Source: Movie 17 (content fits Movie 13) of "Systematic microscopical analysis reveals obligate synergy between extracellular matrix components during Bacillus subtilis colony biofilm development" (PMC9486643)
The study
The authors film colony biofilms of strain NCIB 3610 and of mutants each lacking extracellular matrix components, to test how the matrix affects growth, movement and structure.

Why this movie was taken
It shows the outer edge of a colony of the epsH deletion mutant, which cannot make the matrix exopolysaccharide, on MSgg agar at 30 °C. B. subtilis grows on agar as long chains of connected cells. About 20% of the founding cells constitutively express GFP (bright) and 80% carry no label (dark), for contrast. Single panel, confocal, 10x objective, field about 890 µm wide, one time point every 10 min. The colony interior is to the left; radially outward is to the right. The printed clock gives approximate time since cells were deposited, 10 h 30 min to 22 h 40 min. Scale bar 100 µm.

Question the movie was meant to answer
How do the cells at the colony edge move and occupy the agar over time without exopolysaccharide, for comparison with the parental strain?

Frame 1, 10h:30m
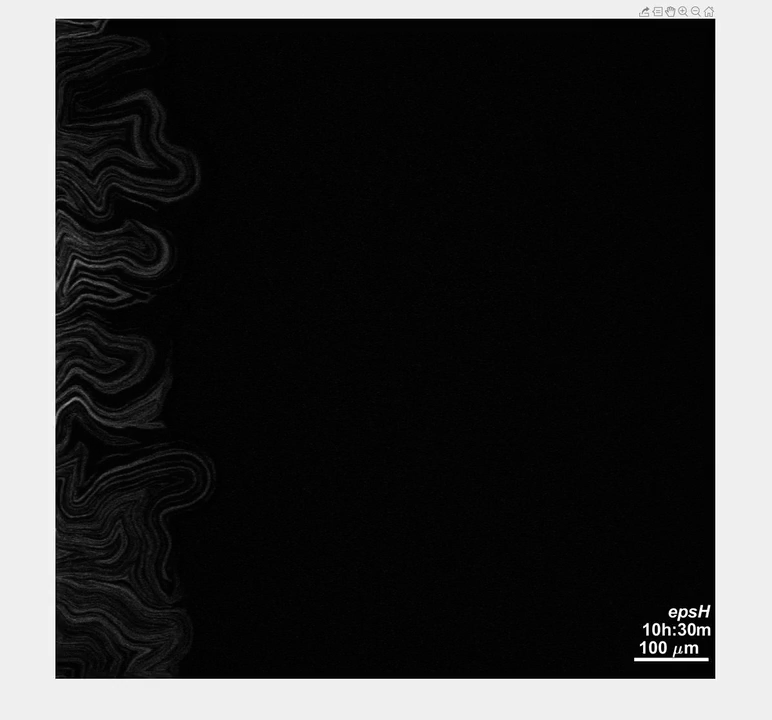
The edge of this *Bacillus subtilis* colony is a layer of long cell chains: daughter cells stay linked after division, so growth lengthens each chain from within. A chain hemmed in by neighbours and by friction with the agar comes under compression and buckles, as shown for chaining *B. subtilis* elsewhere (PMC6533293), and its folds can be pushed onto free agar. GFP passes to all descendants of a labelled founder, so bright strands trace kin within bundles. In the parental strain, cells also secrete exopolysaccharide and the protein fibre TasA; the polysaccharide helps bind cells and is thought to swell the matrix osmotically, aiding spreading. Without EpsH this polysaccharide is missing, so the movie tests how far growth and chain mechanics alone carry the edge outward.

At 10 h 30 min the mutant already has aligned, tightly folded bundles. Nested strands turn through hairpins at the front, so the chains there mostly lead with the side of a loop rather than a free tip, although a few bundles taper to points. Labelled lobes project tens of micrometres beyond their labelled neighbours, but a faint dark outline, probably where the cell layer ends, bridges most gaps between them. Unlabelled chains therefore fill most of those gaps, and the true front is smoother than the bright lobes. Chaining and folding do not require exopolysaccharide here, although the looping chain bundles of *B. subtilis* did need it in another sliding assay (PMC4403855). Speed cannot be judged from one frame.

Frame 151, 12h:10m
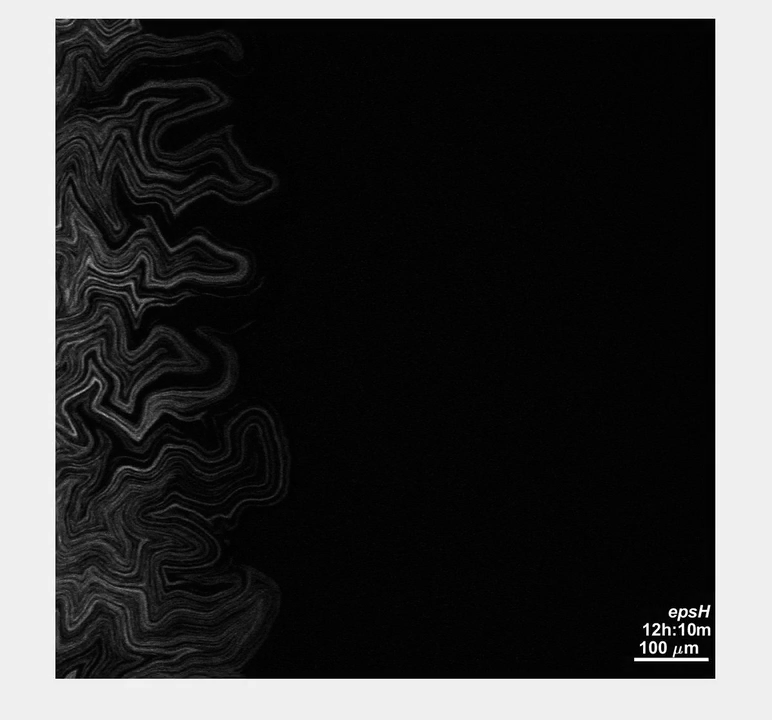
The mutant's edge chains keep spreading by growth and compression: the leading lobes advance about 100 µm in 100 minutes, roughly 1 µm/min, without exopolysaccharide. A recognisable bright kink deeper inside moves only about 30 µm, so the layer between it and the front has expanded. That fits elongation spread along many chains behind the edge, with outer folds carried by the summed growth of those inside them, rather than cells migrating at the tips.

Elongation also outruns the space gained, so chains buckle again. The lower finger swells into a broad, blunt loop as its nearly straight flanks become wavy, and inner folds sharpen into zigzags. One upper lobe divides into two projections around a notch in the labelled strands that does not advance. The faint outline of the cell layer runs well ahead of that notch, so unlabelled chains fill it and it is not a gap in the colony. Labelled strands remain continuous through these bends, so linkage and alignment largely survive. GFP signal rises and falls across the field at almost every time point without rearrangement, which suggests an imaging change, not GFP induction.

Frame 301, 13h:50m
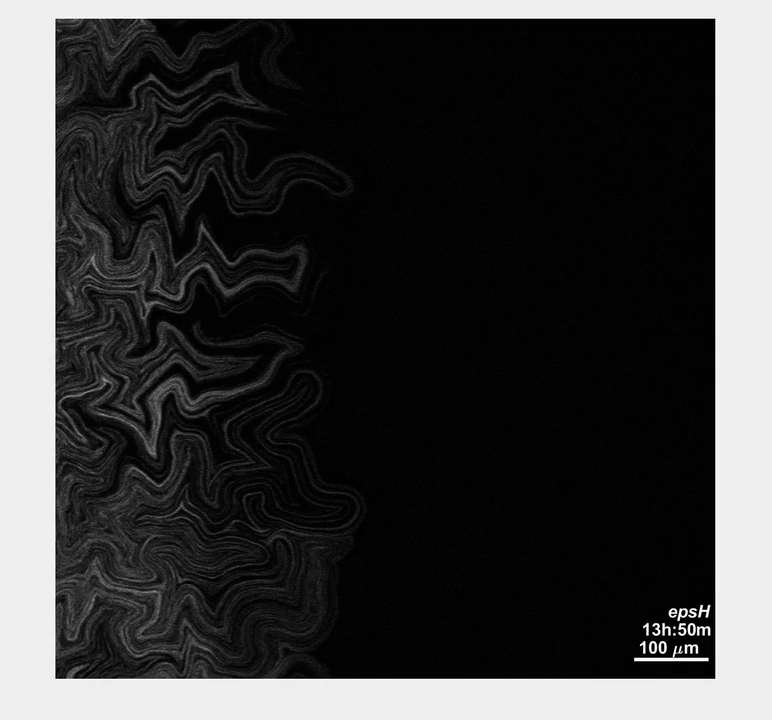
The epsH mutant's edge keeps the same pace: its leading lobes gain another 100 µm or so in 100 minutes, while the sharp bright kink behind them shifts only about 30 µm. Chain growth near the rim therefore still drives expansion at about 1 µm/min without exopolysaccharide.

Growth also pushes folds sideways. The broad lower loop buckles along its blunt front into two rounded lobes, while its rear flank curls inward. By about 13 h this loop has closed the notch beside the bundle below, and labelled strands then run alongside each other at a narrow seam without visibly crossing, so the lineages abut rather than mix. Hemmed in there, the neighbouring bundle's smooth arc becomes wavy, as expected if chains lengthen faster than they can move outward.

Higher up, a lobe narrows into a bent finger. The faint strands curving ahead of the middle lobe advance with it, which supports unlabelled chains filling at least some dark gaps; the true edge may be smoother than the labelled lobes suggest.

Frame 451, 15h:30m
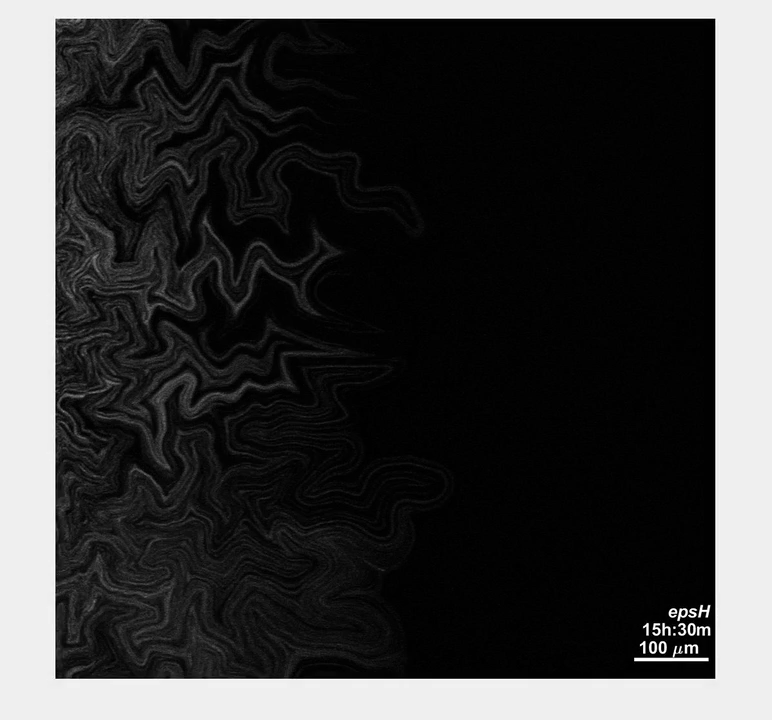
The *epsH* mutant's rim still advances at about 1 µm/min, but chain growth now distorts individual lineages more strongly. The leading lower lobe and the upper finger each gain roughly 100 µm, while the sharp inner kink moves outward by only about 15 µm, so expansion remains concentrated near the rim.

The middle lobe lags, gaining at most half as much. Its shaft buckles from shallow waves into a deep zigzag, and its blunt end caves in and draws out into two horns around faint strands. Below it, a rounded loop is squeezed into a narrow point. The faint outline of the cell layer runs about 100 µm ahead of the caved-in end and moves out with the leading lobes, so unlabelled chains occupy the space in front of this lineage. Their growth probably presses on it from ahead and alongside, drawing its kin into cusps where unlabelled lobes meet. Free labelled tips would not be expected to cave in this way.

Strands stay continuous and nested, so alignment survives strong folding without exopolysaccharide. The late dimming is probably an imaging fluctuation, since brightness rises and falls throughout.

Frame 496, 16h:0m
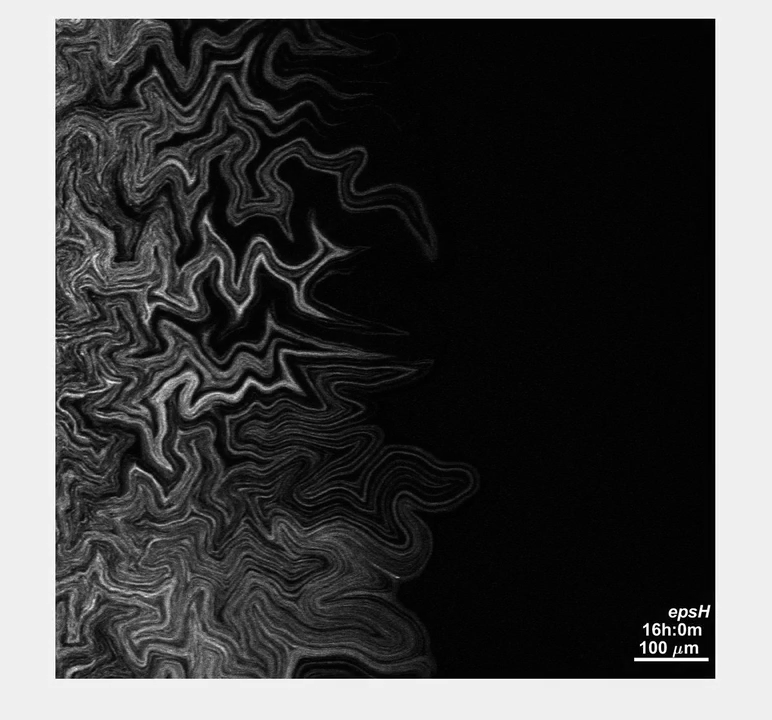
The *epsH* mutant's rim keeps spreading at its established pace: the leading loop gains about 35 µm in 30 minutes, while the zigzag in the middle lineage's shaft moves only a few micrometres. Chain growth behind the rim is therefore still taken up mainly near the free edge.

The middle lineage's two horns lengthen and thin as their tips advance, while their bases lag. Both tips lie behind the faint outline of the cell layer, within unlabelled chains, and the upper horn points at the base of an open notch where two unlabelled lobes meet. This fits labelled kin being drawn out along the seam between growing lobes, better than free tips pushing forward. The upper finger, which runs just inside the outline, narrows from a rounded end to a point and swings sideways into the same notch more than it moves outward. The notch narrows as the lobes on its two sides approach. Beside the leading loop, a smaller loop swells outward against it, narrowing the gap without visible mixing of strands.

Signal recovers, dips and recovers within 30 minutes, which supports an imaging fluctuation rather than changing GFP expression.

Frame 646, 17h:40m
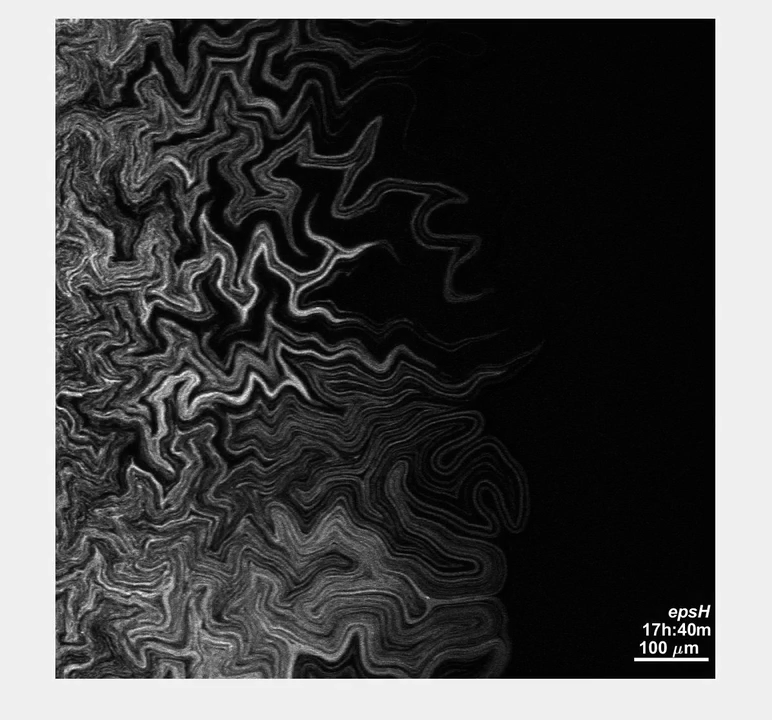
The *epsH* mutant's rim still expands by chain growth, and the lobes in its lower part draw level. The former leading loop gains only about 70 µm in 100 minutes because it buckles and curls sideways, hooking back on itself, while the lobes beside it gain about 100 µm. Its tip meets the next lobe, so growth there increasingly folds chains instead of carrying them outward. The rest of the front is not smooth: the faint outline of the unlabelled layer shows the notch below the upper finger closing, while a new notch opens nearer the upper border.

Where the lower two lobes meet, a speck marking the notch base moves about 40 µm while the lobes advance over twice as far and press together, leaving a seam of abutting lineages.

The fastest labelled strand gains nearly 150 µm and passes the loop. It lies along the flank of an unlabelled lobe, with bare agar on its other side, so it is probably carried by that lobe's growth. A second thin tip follows inside the lobe. Behind them, once-straight strands buckle into zigzags, as does the upper finger, so compression probably follows the drawing-out. The bright inner folds shift only about 10 µm or less, suggesting that the expanding zone has moved on and left them nearly stationary.

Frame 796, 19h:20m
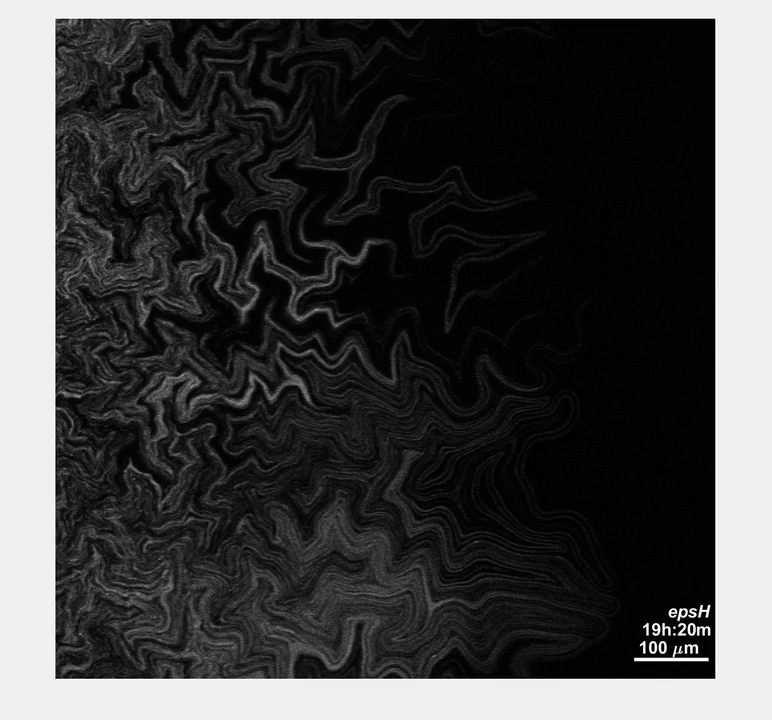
The *epsH* mutant's rim becomes more uneven as growing chains draw folded lineages out radially. The paired lower lobes gain nearly 150 µm in 100 minutes, about 1.5 µm/min, faster than the earlier lobes. The speck at their seam base moves only a few micrometres, so this outer zone has lengthened greatly. Their strands straighten and converge to a blunt point, still without visible mixing.

The hooked loop is drawn out rather than simply unfolding. Its tip slides outward alongside the advancing lower lobe while its two limbs press together, so the cleft inside the hook narrows and closes into the labelled layer. By 19 h 20 min the former loop spans two shoulders, with an indentation between them whose base has stayed put for the last 40 minutes. The faint outline of the cell layer follows the labelled strands around this indentation, so it is bare agar, with no unlabelled chains ahead.

Higher up, outward bends gain about 90 µm and sharpen while the inward bends lag or shift slightly back, again suggesting drawing along seams. The thin horns curl and buckle. Deep folds barely move, so outward transport remains largely confined to the rim.

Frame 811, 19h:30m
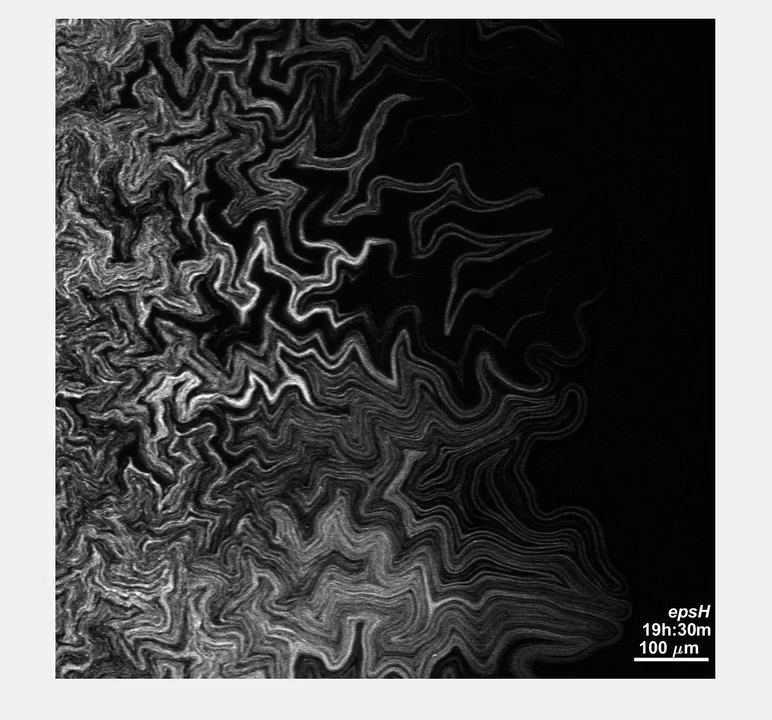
The *epsH* mutant's rim keeps spreading by chain growth at its recent pace, while the interior is almost stationary. In 10 minutes the paired lower lobes gain about 15 µm, still roughly 1.5 µm/min. The shoulder loop above them and the thin horns gain about 7-10 µm. The labelled front between the two shoulders again stays put, so that indentation deepens slightly. Deep folds keep their shape and position to within a few micrometres, which fits chains there being locked in by neighbours and friction, or growing little.

Signal rises abruptly across both old folds and young rim strands without any rearrangement, so this is best read as another imaging fluctuation rather than GFP induction. It also makes faint strands easier to see ahead of the upper finger and near the upper border. Chains therefore already occupy some of that apparently empty agar, which supports the view that the true edge lies beyond the bright lineages.

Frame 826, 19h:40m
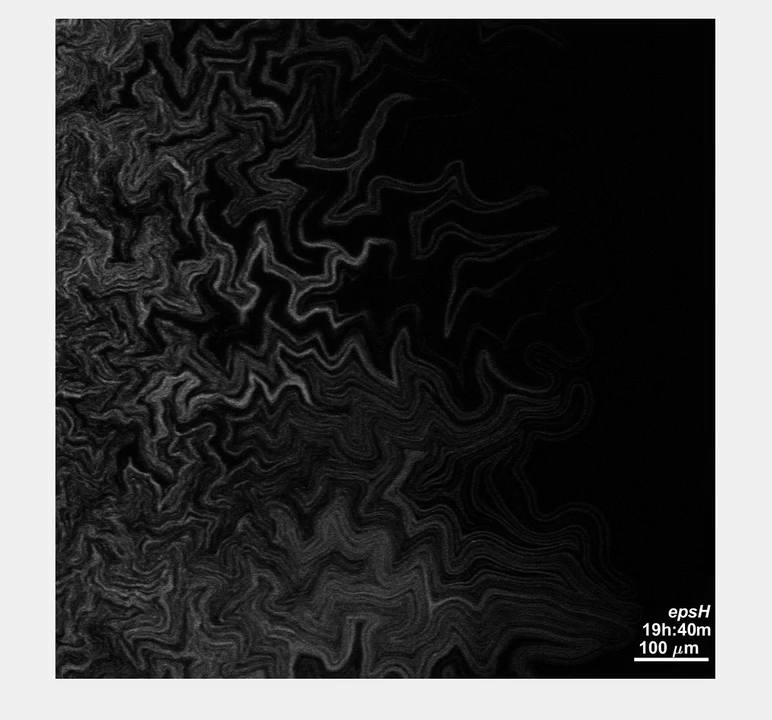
The *epsH* mutant's edge continues its established pattern, with chain growth displacing material outward at the rim and hardly at all in the older interior. In 10 minutes the paired lower lobes gain about 10-15 µm, consistent with their recent 1-1.5 µm/min, though their tips are now faint. The shoulder loop above them and the thin horns gain about 7-9 µm. Deep folds stay in register bend for bend, so any growth there produces no resolvable new buckling or outward movement on this timescale.

The GFP signal falls across old folds and young strands alike, reversing the previous rise. Such a rapid, widespread drop without rearrangement fits an imaging fluctuation better than GFP loss or cell death. The faint strands ahead of the upper finger nearly disappear with it, so their fading is no evidence that chains retreated, and the outermost labelled edge is probably underestimated here.

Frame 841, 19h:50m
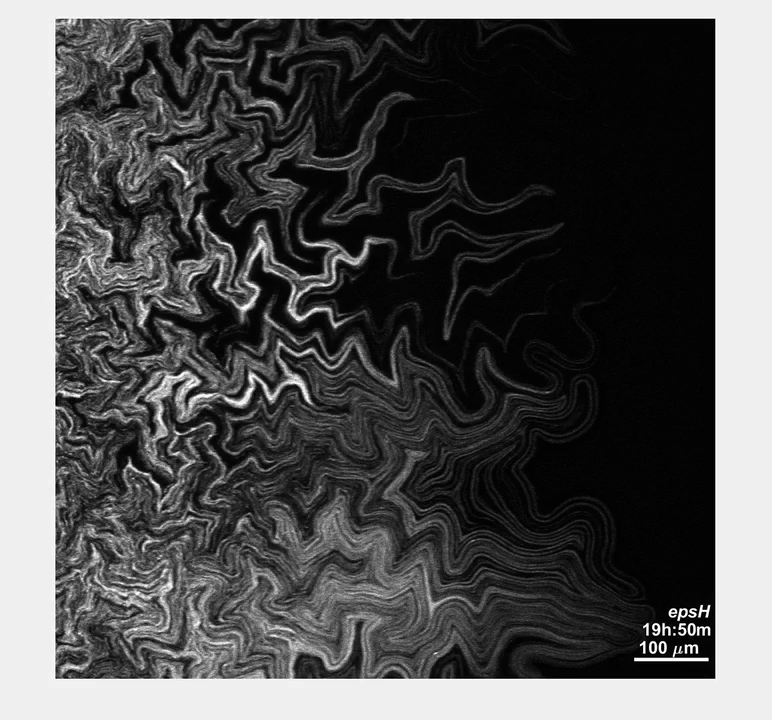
The *epsH* mutant's rim keeps spreading by chain growth at about its recent pace, with no new behaviour in these 10 minutes. The shoulder loop and the thin horns above it gain roughly 6-10 µm, and the lower paired lobes about 10-15 µm, while the labelled front between the two shoulders again stays put. Deep folds keep the same bends and neighbours even as the rim moves, so older chains still look mechanically locked in, growing little, or both; the movie cannot separate these.

GFP signal recovers sharply in old folds and young strands together, again best read as an imaging fluctuation. With it, the faint strands ahead of the upper finger and near the upper border reappear close to where they were. This confirms that those chains had not retreated or died. It also shows that sparse labelled chains occupy agar beyond the bright lineages there, probably among unlabelled neighbours.

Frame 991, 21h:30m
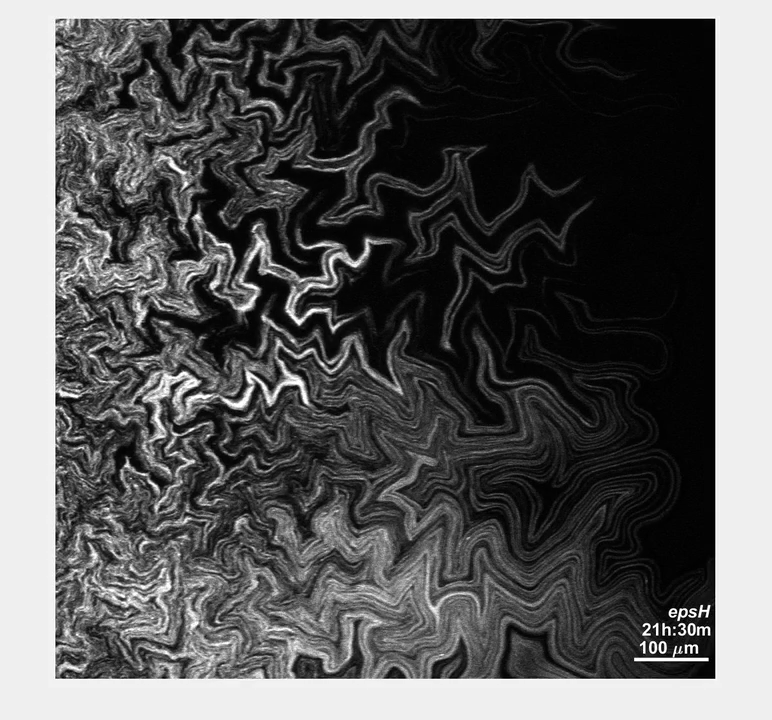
The *epsH* mutant's rim still spreads by chain growth, but recently drawn-out lineages now buckle. The shoulders and the outermost thin loop gain roughly 80-100 µm in 100 minutes (0.8-1 µm/min), while deep folds barely move. The lower paired lobes run into the field edge, so their speed cannot be followed. Behind them, nearly straight radial strands become deep zigzags by about 20 h 50 min. Compression therefore probably follows stretching here, as chains lengthen faster than the front makes room.

The upper finger gains only about 40 µm as it folds into sharp Vs. Just ahead of it the faint outline of the cell layer stalls and becomes an open notch, while unlabelled lobes on both sides advance about 90 µm. Labelled kin are thus again held in a cusp at the base of a notch.

The lower shoulder curls toward its neighbour and meets it by about 21 h, sealing the indentation into a narrow seam. A pocket of bare agar is trapped behind, and it shrinks by more than half by 21 h 30 min as chains grow into it. Strands abut without visible mixing. Near the upper border, sparse labelled strands now lie far beyond the bright lineages, embedded in the unlabelled layer.

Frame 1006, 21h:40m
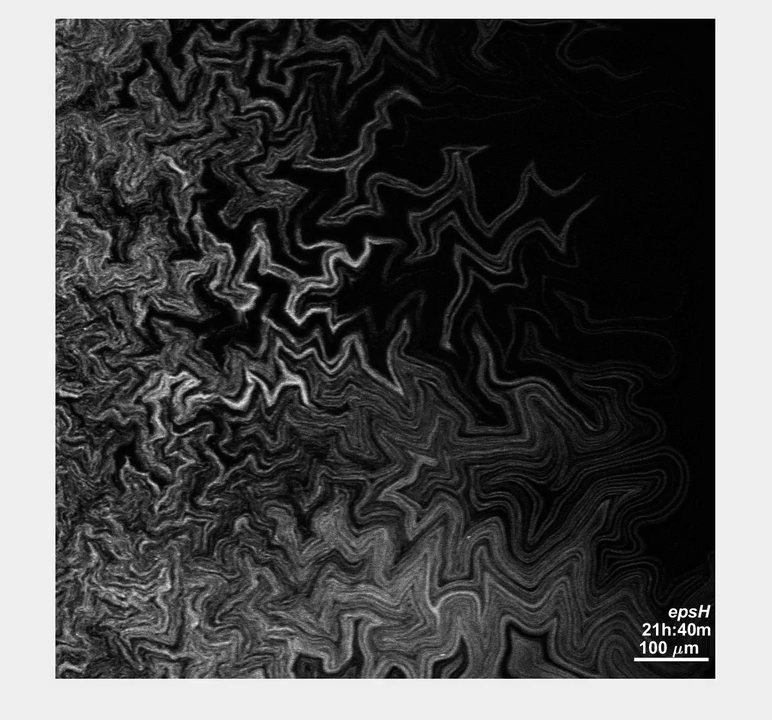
The *epsH* mutant's rim keeps spreading by chain growth, with no new behaviour in these 10 minutes. The outermost thin loop and the two shoulders below it each gain roughly 10-12 µm, about 1 µm/min and close to their recent pace. The upper finger's tips gain only about 5 µm, as expected if much of its lengthening still goes into its sharp V-folds rather than outward transport. The two shoulders move out together with the seam between them still closed, so their lineages probably now advance as neighbours pressed side by side, still without visible mixing.

In the older interior, folds match bend for bend, so any growth there produces no resolvable movement. GFP signal falls across old and young chains at once without any rearrangement, another imaging fluctuation rather than lost expression or death. It leaves the faint outermost strands hard to see, so the labelled edge is again underestimated.

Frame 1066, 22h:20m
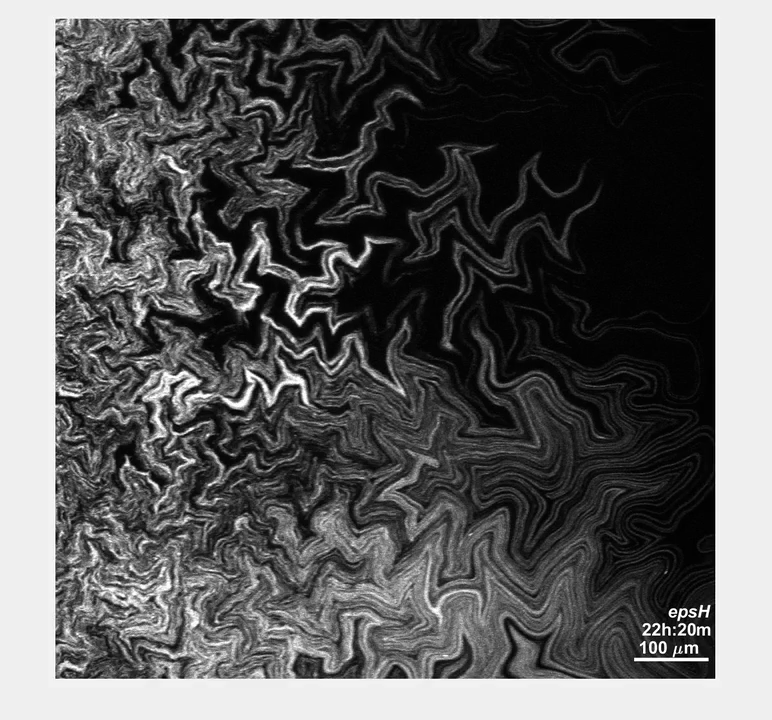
The *epsH* mutant's rim keeps spreading by chain growth and fills the space it had left open. The pocket of bare agar trapped between the two shoulders shrinks almost to nothing over these 40 minutes, so chains also grow inward wherever free surface remains. The outermost thin loop gains about 35 µm, roughly 0.9 µm/min and close to its recent pace. The upper shoulder below it gains a similar distance or a little more and changes from a rounded loop to a narrow point, while the strands between the two fold into a tighter hairpin. The lower shoulder reaches the field edge. This sharpening resembles earlier cusps and probably reflects squeezing between the growing loops on either side.

The upper finger's tips gain under 10 µm, so growth there contributes little to outward spread. Ahead of it, the notch between the unlabelled lobes fades, and the faint outline of the cell layer has left the field in the upper half, so agar that looks empty there is occupied. Sparse outer strands near the upper border bend more deeply inside this unlabelled layer, which fits compression acting on its chains. Older folds remain matched bend for bend. The GFP signal rises, dips and recovers everywhere at once, again an imaging fluctuation.

